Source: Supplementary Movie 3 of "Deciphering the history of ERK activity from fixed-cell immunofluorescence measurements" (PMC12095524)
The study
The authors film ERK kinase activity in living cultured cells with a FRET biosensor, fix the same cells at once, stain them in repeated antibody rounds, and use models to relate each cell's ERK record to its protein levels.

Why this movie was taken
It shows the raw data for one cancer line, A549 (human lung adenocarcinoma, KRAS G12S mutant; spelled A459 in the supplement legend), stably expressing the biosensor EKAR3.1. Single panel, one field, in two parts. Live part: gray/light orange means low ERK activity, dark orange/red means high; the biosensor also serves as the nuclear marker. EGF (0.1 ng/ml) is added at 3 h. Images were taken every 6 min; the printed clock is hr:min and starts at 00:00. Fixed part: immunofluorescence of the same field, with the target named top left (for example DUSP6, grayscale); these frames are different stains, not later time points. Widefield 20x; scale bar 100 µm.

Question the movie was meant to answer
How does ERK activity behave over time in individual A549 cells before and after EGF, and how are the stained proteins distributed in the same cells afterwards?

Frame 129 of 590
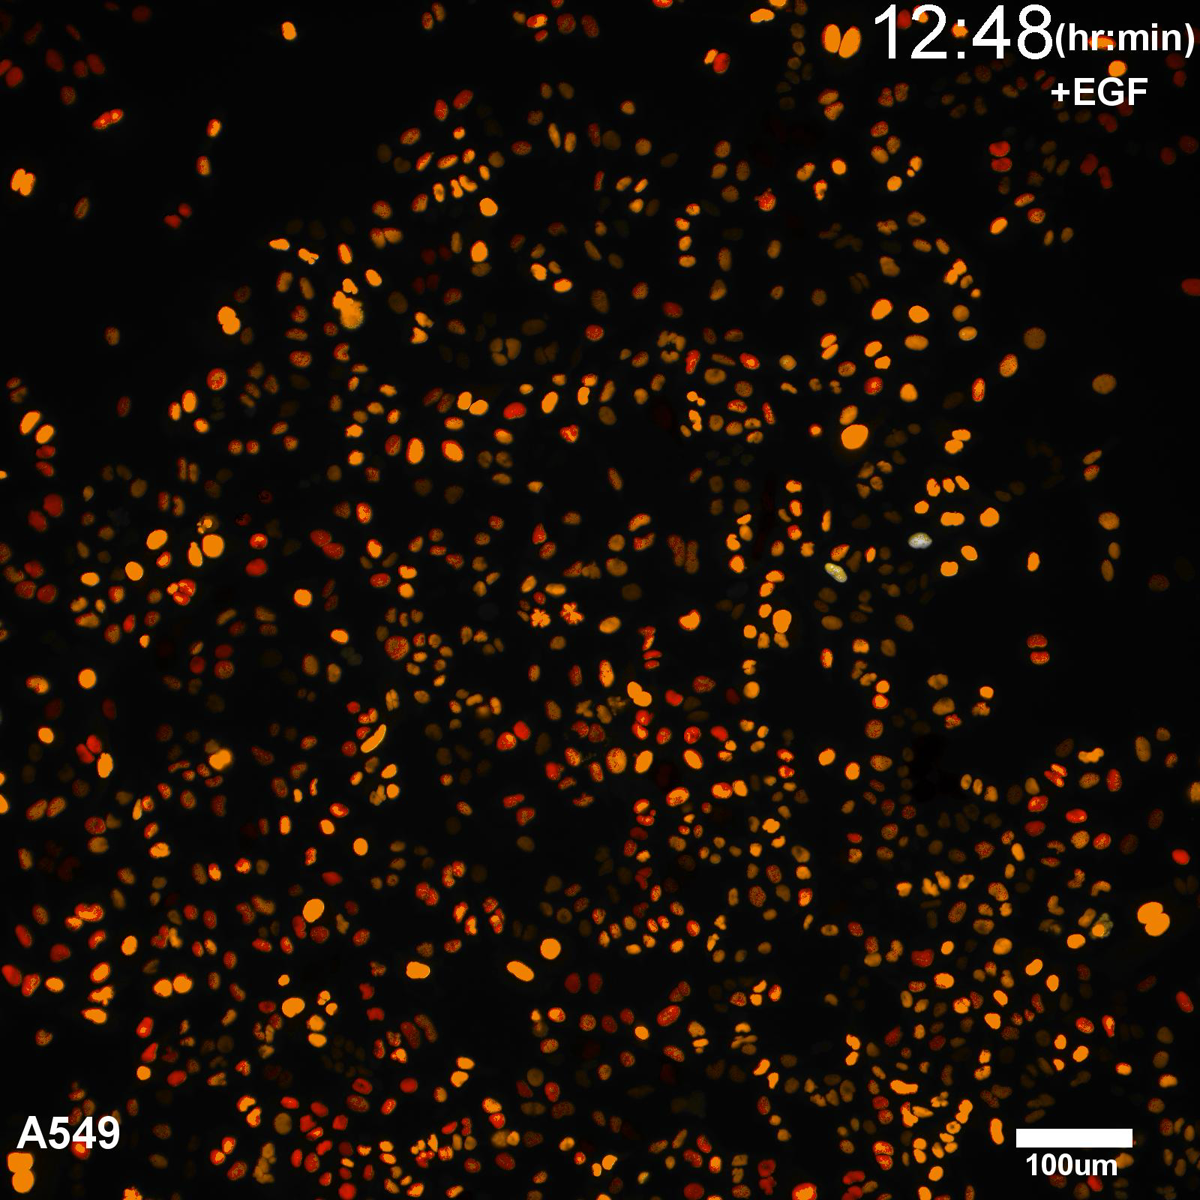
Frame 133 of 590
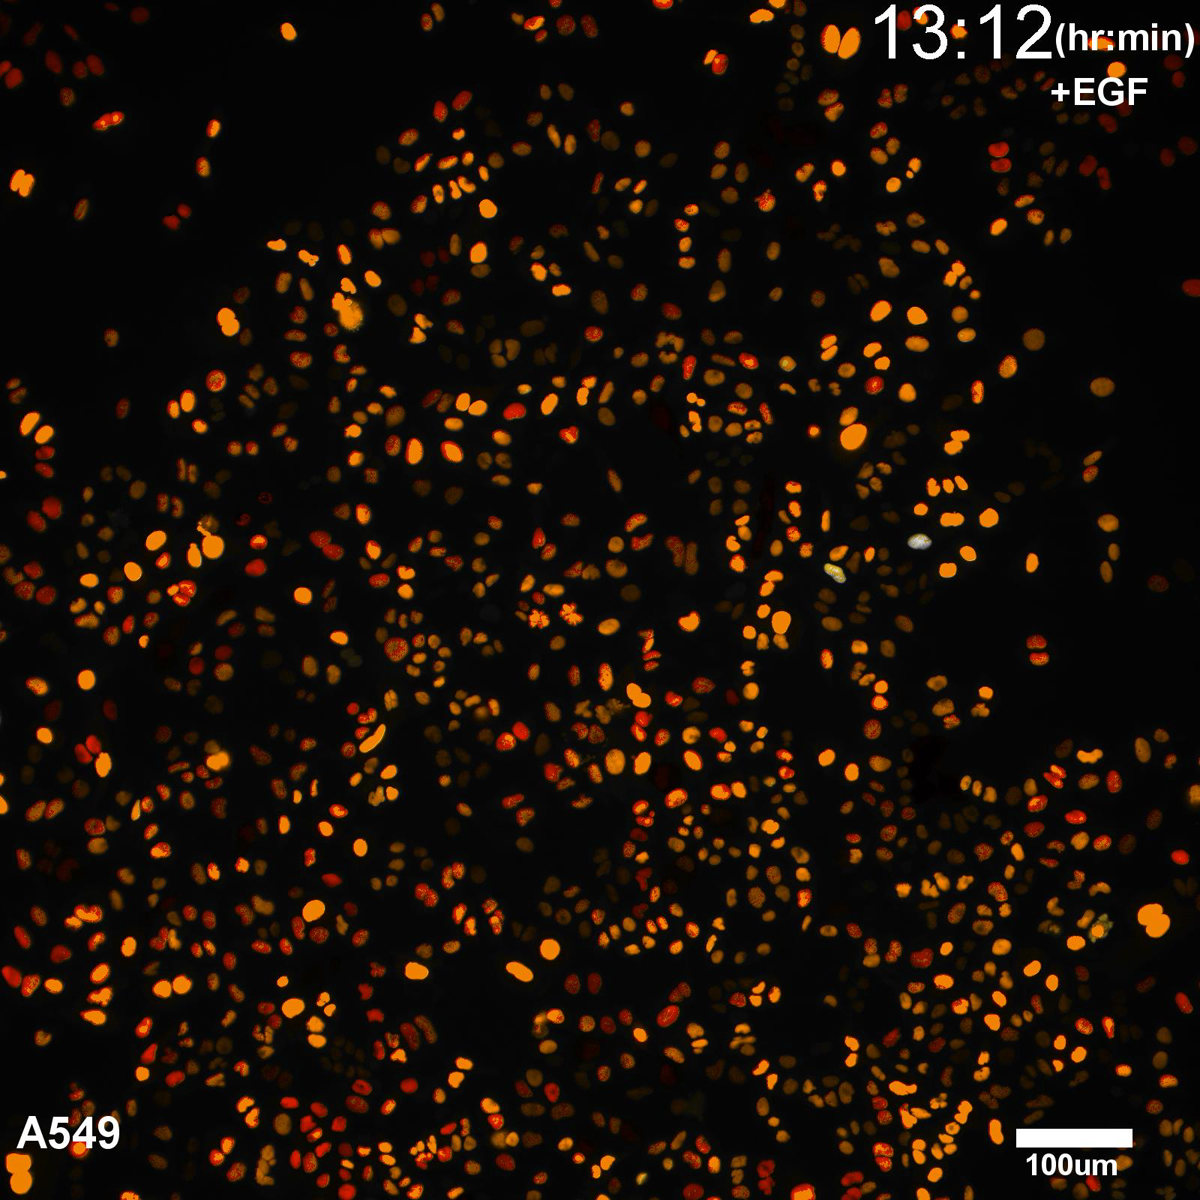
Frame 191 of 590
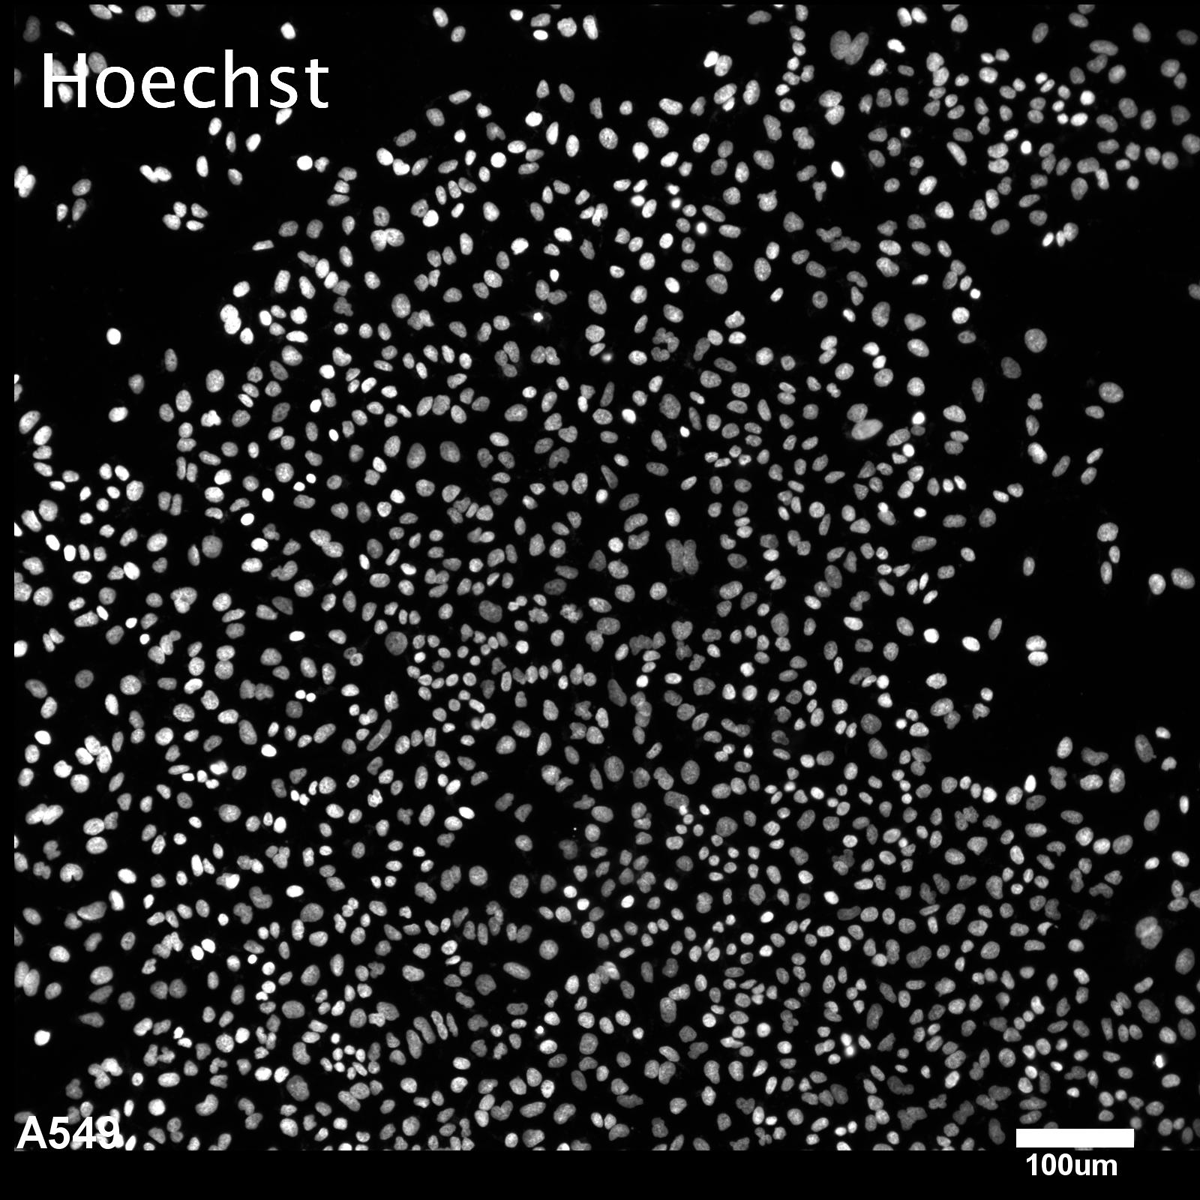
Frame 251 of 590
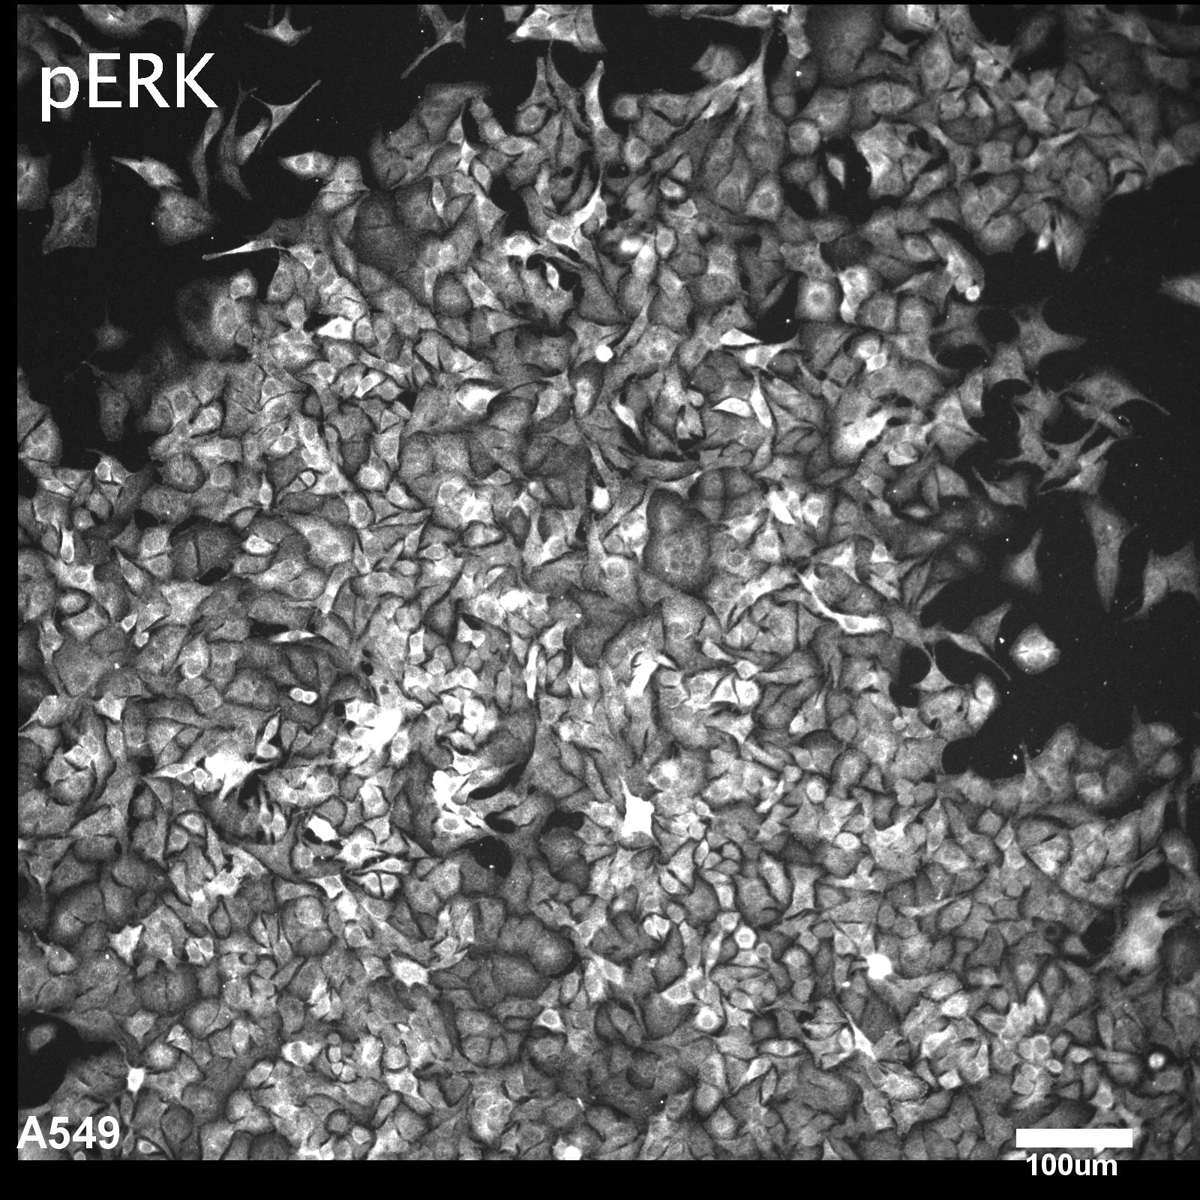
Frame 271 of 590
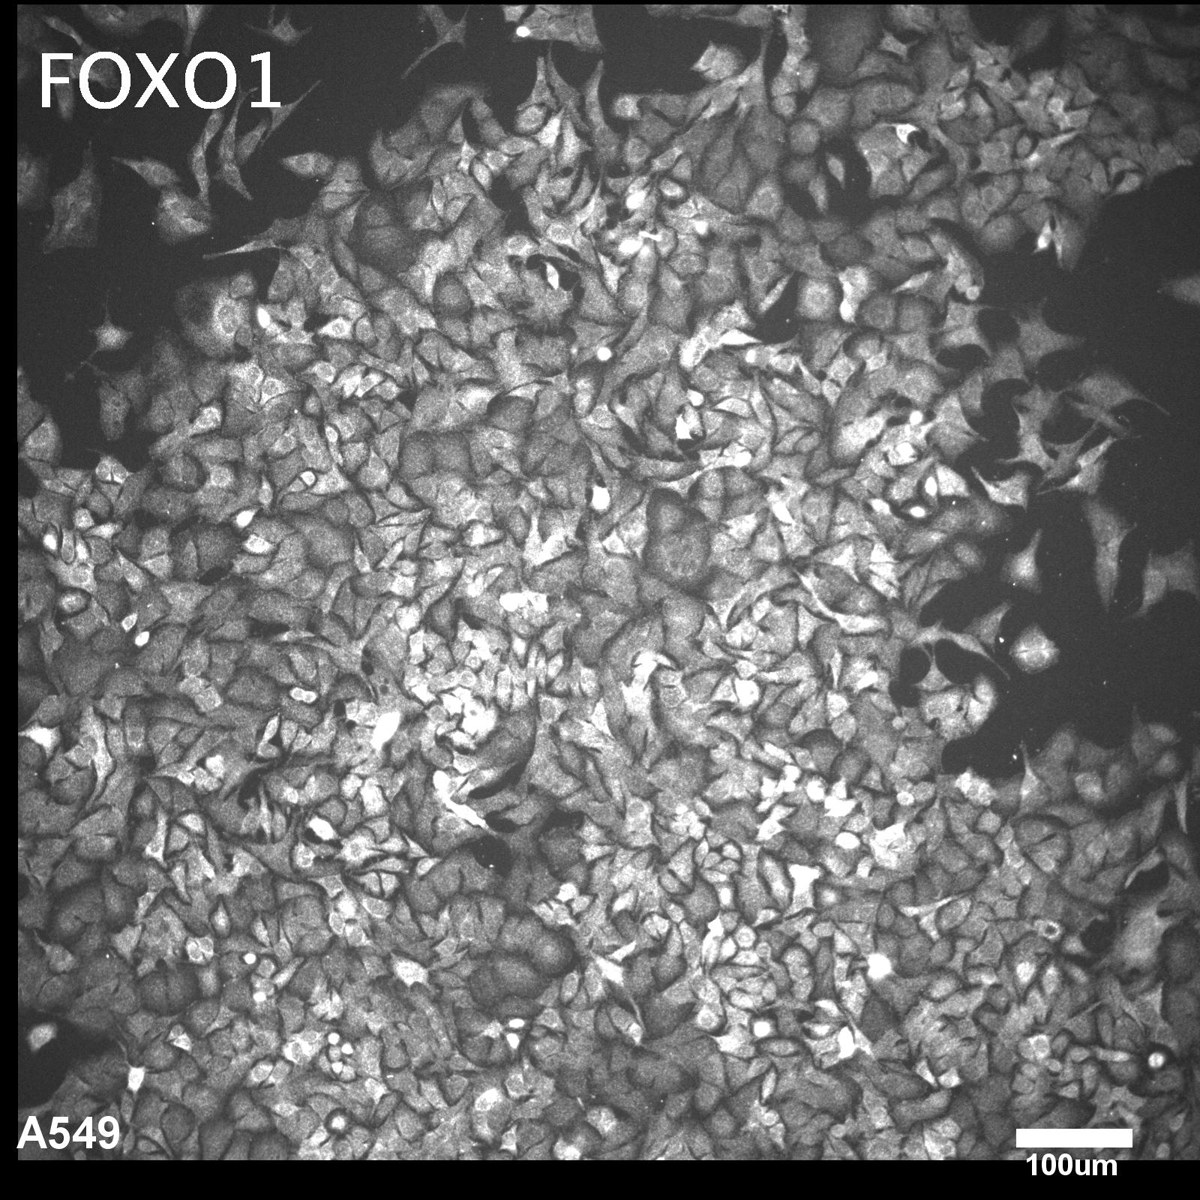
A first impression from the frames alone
A file of stacked neighbours appears ERK-high late and carries several of the strongest Egr-1 nuclei. Late live frames show vertically stacked nuclei here reading high. In the Egr-1 stain several saturated nuclei form a short line in nearly the same place, and Fra-1, c-Jun and phospho-ERK also look bright there. Egr-1 is otherwise strong only in scattered cells, so a line of positives suggests a shared local cause. Established: Egr-1 is a short-lived product of ERK activity. Inference: clonal inheritance, ligand passed between touching cells, or compression could create the group. Stacking adds widefield signal, but should not by itself saturate a nuclear stain that is faint in other crowded cells.

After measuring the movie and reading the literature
Egr-1-bright "file" is small pairs, not one line
A short line of lung cancer cells bright for Egr-1, a short-lived ERK product, is two matched cell pairs and a trio with Egr-1-dim cells between them; close neighbours resemble each other in Egr-1 mostly when their biosensor brightness also matches, which may mean they are sisters, though most Egr-1-bright cells have no bright cell next to them.

What cannot be tested comes first: no birth was followed and no ligand was blocked, so neither kinship nor signalling between cells is proved here.

Egr-1 is a short-lived product of ERK signalling, so a line of bright neighbours suggests a shared local cause. I registered the stains to the live record and measured about 1,460 nuclei. Six nuclei in the column are truly bright, at the 96th percentile or above. But the file is broken: Egr-1-low nuclei lie between and beside a top trio, a middle pair and a low pair, and the groups differ in pRb and pERK. Allowing any direction, alignment gives p from 0.03 to 0.62 by threshold. Stacking does not explain the four brightest, whose Hoechst is low.

The cells with usable traces were ERK-high late, but had been so since EGF or earlier rather than turning on late. One ERK-high neighbour is Egr-1-low, and across the field Egr-1 follows late ERK only weakly (rho 0.27). The colour is a display proxy that saturates.

Some grouping is real at pair scale. First and second neighbours of high cells are high about three times as often as expected. Still, only 24 of 97 high cells have a high cell within 20 µm; most stand alone.

Which neighbours are alike? Close pairs with matched biosensor brightness, a rough family mark, share Egr-1 (rho 0.48, 210 pairs); unmatched pairs do not (0.03, 189), and a spatial bootstrap keeps them apart. At threshold 60, 6 matched and 0 unmatched pairs are both high. At 40 and 100 that count is not significant. MCF10A agrees; HCC827 agrees only at the shortest range.

Evidence the other way is also here. Excess within 25 µm persists beyond mutual pairs. In the top trio, a cell almost without biosensor is bright beside a well-labelled one, which matched sisters do not explain, while its neighbour's own match is below threshold. Two cells near the middle pair match it fairly well but are Egr-1-low. Matched pairs also share cell-cycle marks.

I infer, at 55-60%, that shared origin or state makes small Egr-1 groups, with contact signalling a live rival. The paper reports larger Egr-1 clusters in MCF10A, the weak late Egr-1 link in A549 and better regional models; in what I could open it shows no A549 cluster and no such contrast. Supplementary Figs S5-S8 were unavailable. Searches found no direct precedent. The column is mostly ordinary; the matched-pair contrast is the modest remainder.

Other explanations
1) Ligand or contact between neighbours, alone or added to kinship: about 25%. For: excess within 25 µm beyond mutual pairs; y666/y680 unmatched but both bright; HCC827 unmatched pairs still rho 0.30. Against: A549 unmatched close pairs rho 0.03, 0 of 28 both high at threshold 60, though 4 both-high and 46 one-high at threshold 40; negatives lie within the column.
2) Shared cell-cycle phase or position rather than kinship: about 10%. For: EZH2 and pERK stay alike even in unmatched pairs at 30-45 µm (0.41, 0.25), i.e. regional gradients. Against: Egr-1 is only 0.04 there.
3) Compression or stacking optics: about 5%. For: Hoechst rho 0.26 field-wide and 92nd percentile at y680. Against: low Hoechst in the four brightest; enrichment survives strata of area, Hoechst and density.
4) Split nuclei: under 5%. Column partners are visibly separate, but field example E looks lobed, so a few false pairs are possible.
Chance alignment of the groups is part of the preferred reading.

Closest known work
Nearest opened: PMC12095524 (the source). Same: Egr-1 follows recent ERK; Egr-1-high neighbour clusters in MCF10A. Differs: those are groups of 5-30 cells tied to ERK bursts; no A549 cluster and no matched-versus-unmatched neighbour contrast in what I read. Left as new: only that contrast.
PMC10754288 (opened, passages; ERK review): short-range paracrine ERK spread over 3-4 cell diameters and divergence through protein copy number; names both rival causes, no sister Egr-1 test in the passages read.
PMC8548211 (abstract only): EGFR ligands carry ERK waves between cells.
PMC9482348 (abstract only): KRAS mutants promote ADAM17 shedding of ERBB ligands in lung cancer cells; makes the ligand rival plausible.
PMC7856305 (tried, not in the open collection): by its title on local signals and gene-expression heterogeneity; unread and possibly closer.
Likeness of sister cells in signalling is general knowledge, recalled, not tested here.

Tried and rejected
Contiguous single file: rejected (Egr-1-low cells interleaved; weak over all directions). Late-onset ERK: rejected. 'Most Egr-1-high cells come as pairs', implied in my first draft: withdrawn; 24 of 97 have a high neighbour. 'All three column pairs are mirror twins': narrowed to the top and middle. Larger patches: no excess in A549, but the same test also missed the larger clusters the paper reports for MCF10A (a different field or dose may explain this), so that negative is weak. Late-red percentiles in a check are wrong (cells without values counted); a check ranks used. Late-ERK pair concordance not relied on, as the colour score varies with brightness (rho 0.34). First registration script failed.

